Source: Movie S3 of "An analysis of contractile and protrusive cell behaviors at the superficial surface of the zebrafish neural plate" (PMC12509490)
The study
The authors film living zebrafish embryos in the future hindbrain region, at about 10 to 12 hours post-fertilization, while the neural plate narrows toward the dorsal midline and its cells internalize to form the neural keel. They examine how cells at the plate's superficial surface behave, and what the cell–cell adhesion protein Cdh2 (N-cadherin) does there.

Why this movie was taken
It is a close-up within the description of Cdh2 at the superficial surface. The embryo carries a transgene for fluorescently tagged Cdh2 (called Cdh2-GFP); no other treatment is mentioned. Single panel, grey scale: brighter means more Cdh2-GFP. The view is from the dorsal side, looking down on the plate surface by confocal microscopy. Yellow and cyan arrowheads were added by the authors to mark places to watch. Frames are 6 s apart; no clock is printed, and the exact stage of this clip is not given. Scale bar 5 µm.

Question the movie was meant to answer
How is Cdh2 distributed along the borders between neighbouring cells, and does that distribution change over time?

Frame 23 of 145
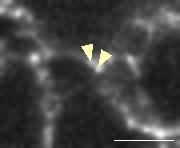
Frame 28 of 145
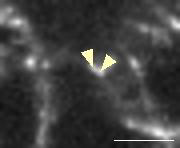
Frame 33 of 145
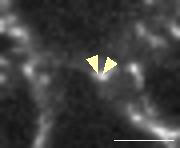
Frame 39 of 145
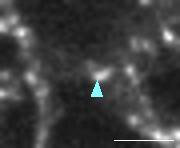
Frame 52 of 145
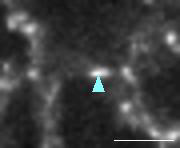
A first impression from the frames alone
A junction corner splits, parts to almost 3 µm, then closes again: a possible reversed neighbour exchange. Seen: at about frames 23-28 a small Cdh2 focus appears beside the round corner accumulation, at the upper end of the side border. The two part from about 1.1-1.3 µm (frame 25-28) to about 2 µm (frame 52, when the side border looks Y-shaped) and about 2.9 µm (frame 79). They then close to about 2.3 µm (frame 92), 1.9 µm (110), 1.5 µm (122-130) and 1.3 µm (145). A faint punctum can be followed by eye from about frame 79-83 to the end, so the punctum in my note 15 was probably not newly condensed. The side border beneath it is largely lost to haze. Established: in epithelia, one multicellular corner can resolve into two three-cell corners with a new edge between them. Inference: the two foci may mark corners bounding an edge that grew for several minutes and then shrank, as in an abortive neighbour exchange or a small cell surface being exposed and then lost. The identity of the focus across frames 54-79, where it is streaky and dim, is the weak link.

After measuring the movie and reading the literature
Two adhesion spots part and close again
In one pair of cadherin spots at one cell corner of a living zebrafish neural plate, the spacing grew from about 1.2 to 2.8 µm and fell back to 1.4 µm over twelve minutes; what moved them, and whether cells briefly swapped neighbours, cannot be told from this movie.

What the reading needs, and what failed, comes first. A reversed neighbour exchange requires four identified cells and an edge that grows and shrinks. The single Cdh2 channel shows neither, and my attempt to find whether the upper-left border ends at focus A or at focus S was unstable. My own first alternative, that the pair simply rides on pulsing of the whole border, also failed: A-S correlates with the longer span A-B (0.68 detrended) no more than expected because one is part of the other (0.61, range 0.37-0.80), and A-S against the adjoining S-B gives 0.07, p 0.83.

What is seen is one pair of Cdh2 foci at one corner. The small focus S was found in 117 of 122 frames when followed backwards. The spacing runs 1.2 µm at frame 24, 2.7 at 56, 2.2 at 68, 2.8 at 80 and 1.36 at 145, matching the first reader. Three details change. S is already separate, 1.1 µm from A, at frame 20, so a split was not seen. There are two maxima, 2.3 min apart. And during frames 47-58 S is a streak whose lower end fades while its tip becomes the later punctum, so part of the first opening may be a change of which end is followed. The later closing does not depend on that.

The motion is mainly local. In frames 50-66 A-S grows while S-B shrinks; in 92-145 A-S closes by 1.01 µm and S-B by 0.24 µm. I think two adhesions moving around a mobile corner, without a completed exchange, is most likely (about 50%). In Movie S2, 2 of 6 inspected candidate pairs lie on straight borders and also part and close, so such a curve does not need an exchange. But local closing would equally suit a shrinking new edge (about 18% with corner sliding). A slanted or overlapped border, a change of identity, or a small gap remain. The cause is untested, and the match to the paper's 2-3 min oscillation rests on one interval.

The paper reports dynamic, fusing puncta, oscillating borders and some intercalation; I found no account of this pair in the text or in Figs 1-4 and 6, and Fig S2B could not be displayed. Reversible exchange is documented in the fly notum (PMC5703647). Even the strongest reading would be a new case of a known kind, and it is not shown. A membrane marker with fast z-stacks would decide.

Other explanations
1. Reversed or abortive neighbour exchange, including a corner sliding between A and S (about 18%). Required tests: identify the four cells meeting at A and S, and show an edge growing and shrinking. Neither could be done. For: four borders seem to meet near A at frame 14 and a Y is seen at 50-56; closing is local to A-S; with a tolerant path measure A-S is brighter than S-B at frame 50 (80 v 40) and 122 (79 v 58). Against: between those times A-S is hazy, 48-63 at frames 58-114 (background 24-30), similar to S-B (43-66); straight-line minima reach 43-59 at 54-114. The trace of the upper-left border jumped between A and S and gave no answer. Closing to 1.36 µm is not a restored corner.
2. Slanted border, overlapping lamella, or movement through the imaged depth (about 17%). For: wide haze below and between A and S at 58-110; Fig 3 shows protrusions lying over neighbours. Against: A and S remain sharp. No depth series, so not testable.
3. Identity change during the 47-58 streak makes the early and late halves different adhesions (about 10%). For: the two trackers diverge there. Against: continuous tip outside five frames; the late closing, 2.8 to 1.36 µm (frames 80-145), does not depend on it.
4. Small intercellular space opening and closing (about 5%). The dark pocket at 52-60 fits; Fig 6K counts such spaces in wild type; Cdh2 alone cannot tell space from cell interior.

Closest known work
Nearest: PMC5703647 (opened at passages), Drosophila notum: neighbour exchanges driven by junction-length fluctuations are often reversible, and many four-way corners reform the lost junction. Same idea as the proposed reading; differs in animal, in E-cadherin, and in that cell outlines were traced. What would remain new is only the tissue and Cdh2 foci at both ends, and that is not shown here.
PMC12509490 (source, opened): same tissue and reporter; dynamic, fusing puncta and oscillating borders; not this pair.
PMC6037471 (opened at passages), Drosophila germband: three-cell corners slide, and E-cadherin gathers at corners in cycles tied to cell-area oscillation; motion there is progressive and ratcheted.
PMC6372647 (opened at passages): same line; Cdh2-GFP enriched at the dorsal surface; no corner splitting in the passages read.
PMC5589913 (abstract only): fly embryo; without Rab35 function contractile steps reverse.

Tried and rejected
Whole-border pulsing as the cause of the A-S curve: my first reading, withdrawn because the A-S/A-B correlation is no larger than part-whole arithmetic gives and A-S/S-B is not significant. Forward tracking of S: follows the fading lower end, then noise. Locating this crop in Movie S2: sequence match at most 0.47, at the edge of the time range; not convincing. Automatic count of part-and-close pairs in S2: 21-23 events at z 4, 16 at z 6, but positive control failed (0 in downsampled S3), so not used as a rate; row 5 of the six inspected is in cytoplasm. Tracing the upper-left border to A or S: unstable. S9 wild type: 5 min, no Cdh2, not decisive.

